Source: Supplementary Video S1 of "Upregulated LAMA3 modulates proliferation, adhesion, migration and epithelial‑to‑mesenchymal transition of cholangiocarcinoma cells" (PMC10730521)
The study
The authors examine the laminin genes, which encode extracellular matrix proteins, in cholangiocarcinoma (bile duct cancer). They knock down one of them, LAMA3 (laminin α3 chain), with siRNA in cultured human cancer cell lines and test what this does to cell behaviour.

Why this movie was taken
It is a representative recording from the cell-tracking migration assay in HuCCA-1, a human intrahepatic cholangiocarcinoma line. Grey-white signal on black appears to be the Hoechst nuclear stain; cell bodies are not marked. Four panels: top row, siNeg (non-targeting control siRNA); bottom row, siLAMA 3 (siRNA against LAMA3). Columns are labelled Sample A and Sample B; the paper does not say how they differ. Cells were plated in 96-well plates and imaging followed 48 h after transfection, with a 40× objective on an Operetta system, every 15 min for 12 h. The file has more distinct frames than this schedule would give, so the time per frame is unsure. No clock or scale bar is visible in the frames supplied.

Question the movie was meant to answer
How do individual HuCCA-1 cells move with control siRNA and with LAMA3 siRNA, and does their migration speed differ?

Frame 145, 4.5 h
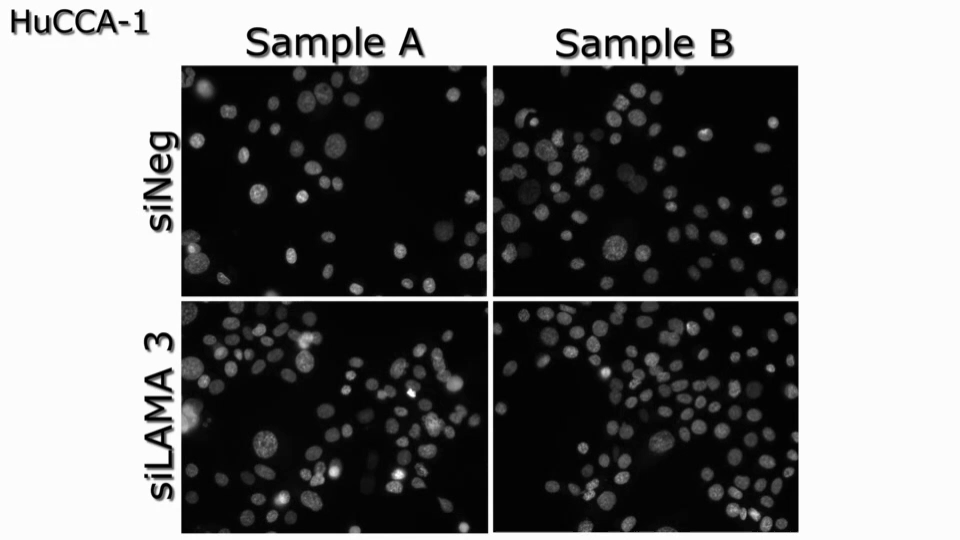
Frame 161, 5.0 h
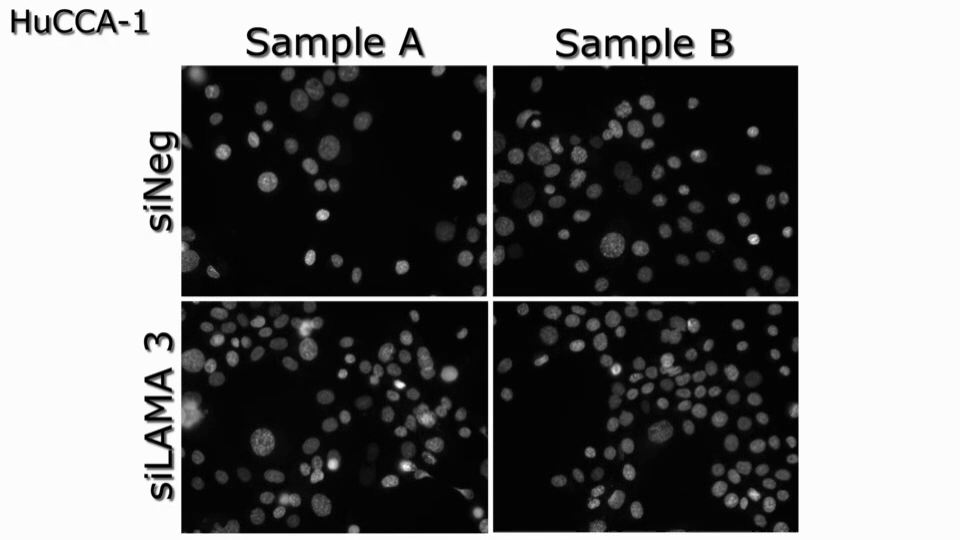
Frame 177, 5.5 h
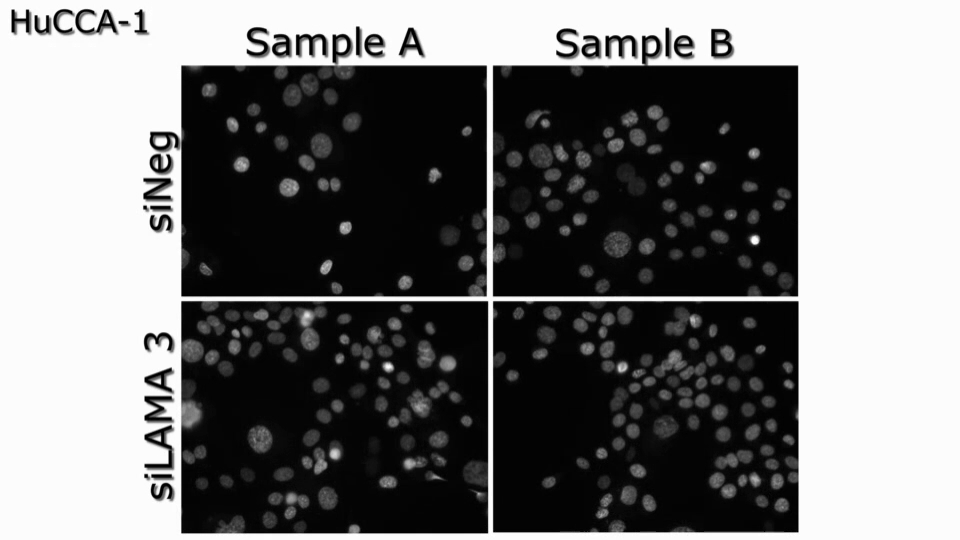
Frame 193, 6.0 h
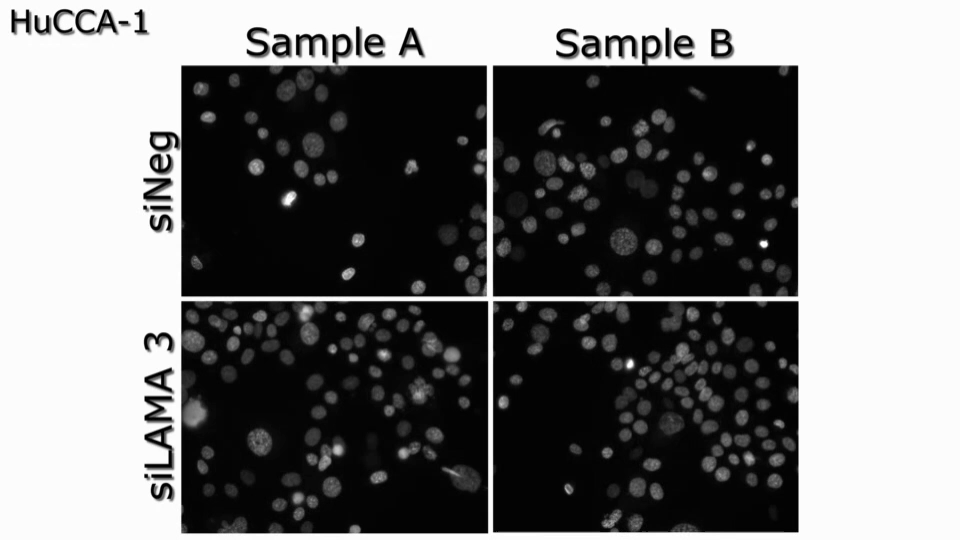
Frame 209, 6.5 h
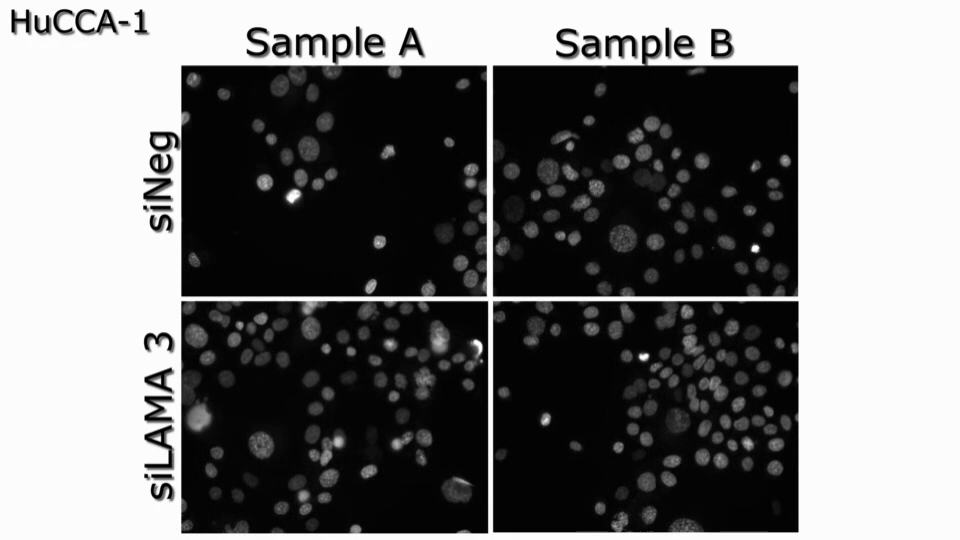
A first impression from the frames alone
Two nuclei stretch into facing teardrops and one ends as a rigid bright rod beside a giant nucleus. Seen: two round nuclei of similar signal move apart as teardrops with facing points. One leaves the field. The other becomes a straight rod that lies across a giant nucleus and then along its rim, bending and moving with it. Known: chromatin bridges transmit tension between separating sister nuclei. Inference: bridge pulling is the simplest reading. The late rod could be a collapsed nucleus, a dead cell, or a nucleus trapped against the giant cell. No bridge is visible in the middle.

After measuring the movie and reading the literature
Two nuclei apparently tethered; one becomes a rod
In one field of bile-duct cancer cells, one pair of neighbouring nuclei grew points aimed at each other as they moved apart, and one of them then became a thin bright rod while keeping about 90% of its DNA signal, as might happen if an unseen thread joined them.

First, what is untested. No thread is visible, the division was off-field, and no tension or membrane marker exists. One test went against the tether: over the whole track the two nuclei share movement no better than 16-20% of 229 control pairs. Everything below is 1 pair in 1 panel.

What happens. In siLAMA3 Sample A two ordinary-looking nuclei come into view close together at the lower edge at about 3-3.5 h. As they move apart each grows a point facing the other. In 7 of 7 successive real images the points aim at the partner within 13 degrees for one and 8 for the other, while the centres go from 28 to about 48 px apart and then nearly stop separating. The stain brightens toward the tail in both. The lower nucleus then leaves to the right. In the last interval in which both are measured, both step right by 10-13 px, when only 2 of 80 nuclei in the panel move so far. The upper one becomes a rod 4.4 times longer than wide.

The rod is a whole nucleus. It keeps about 90% of the stain it had when pointed, still so when clear of the giant nucleus, which removes the doubt about debris or fibres. It leaves the field at about 8.25 h without fragmenting; viability is unknown. It is not rigid, since it bows late.

Why. Mutual pointing, slowing separation and a late shared step are what a loaded tether would do. A chromatin bridge between sisters fits best (about 60%): bridges survive into interphase, stretch as cells crawl apart and lose label, elongate nuclei, and occur in related bile-duct cancer lines. Similar DNA content is weak evidence (19% of random pairs). Compression blocks would hide a dim thread. A cytoplasmic strand remains a serious rival.

The giant cell. Tails precede its nucleus, and the rod keeps its direction as that nucleus moves away. But the final collapse coincides with its arrival, so squeezing may contribute.

Generality. No second convincing case in the other panels or S2, with a scan that finds the known pair in under half its images. Nothing ties it to LAMA3. The source paper uses the movie only for migration; Fig. 8, both files, shows fixed staining and whole-cell shape.

Verdict. The observation is real; the likely cause is known but unproven. What is left over is one lasting rod. Unpublished brightfield and raw Hoechst stacks come first, then GFP-BAF with a lamin label.

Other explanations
1. Non-DNA tether (lasting intercellular bridge, retraction fibre or cell contact pulling through the cytoskeleton), about 23%. Explains pointing and the late shared step with no DNA thread. Against: sharp points with a bright core in both nuclei. Untested; brightfield was recorded but is not in the movie.

2. Squeezing by the giant cell alone, about 9%. For: the rod forms as its nucleus arrives, lies over and beside it, and bows near it; its cytoplasm is unmarked and could reach further. Against: tails begin at k16-k18, before its nucleus enters (about k19-k20); the rod keeps its axis as the nucleus moves away.

3. Chance pair of tailed migrating nuclei, about 5%. For: co-movement over the whole track is ordinary, and mildly pointed nuclei are common (7-10% of S1 objects by the loose criterion). Against: mutual pointing in 7 of 7 images.

4. Dying cell or debris, about 3%. Against: signal conserved, no fragmentation for about 2.5 h.

5. Imaging artefact: excluded by separate raw images and by neighbours' motion.

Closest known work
Nearest: PMC7347108 (Umbreit 2020, passages opened): live interphase chromosome bridges stretched by migration, up to about 150 um, broken with actomyosin; histone label lost in stretched bridges. Same: connected cells moving apart, tether hard to see by DNA label. Differs: bridges induced and labelled; no rod-like whole nucleus in the passages read.

PMC12528419 (passages opened): nuclei with intact bridges elongate along the bridge under LINC-dependent tension. Differs: oval, milder, in cytokinesis.

PMC8505897 (passages opened): bridges in 9.79% of G1 cells in an induced system.

PMC12531121 (passages opened): chromatin bridges among segregation errors in cholangiocarcinoma lines (KKU-M055, KKU-100, KKU-213A); HuCCA-1 not matched.

PMC10509460 (passages opened): SiR-Hoechst plus light causes severe anaphase bridges; different dye.

PMC12940321 (review, passages opened): restates nuclear tension.

PMC4687025 was requested but not in the collection.

Left as new: one nucleus becoming a lasting rod with its signal kept.

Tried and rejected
Thread search by averaging repeated frames: defeated by codec blocks. First segmentation merged U with neighbours; replaced by watershed. Facing-tail scans: a check missed the known pair, so its negatives do not count; a check found it in 2 images but segmented two S2 panels poorly; a check found it in 3 images, with the 18 displayed other hits looking like ordinary, crowded or bright dead-looking nuclei. Aspect-ratio scan of S1: hits in si A were 8, at least 7 of them this rod by position; 1 marginal hit each in Neg B and si B. Whole-track co-movement as proof of a tether: rejected (16-20% of 229 control pairs do as well). Equal DNA signal as proof of sisterhood: rejected (19% by chance). A LAMA3 effect: untestable, n = 1.

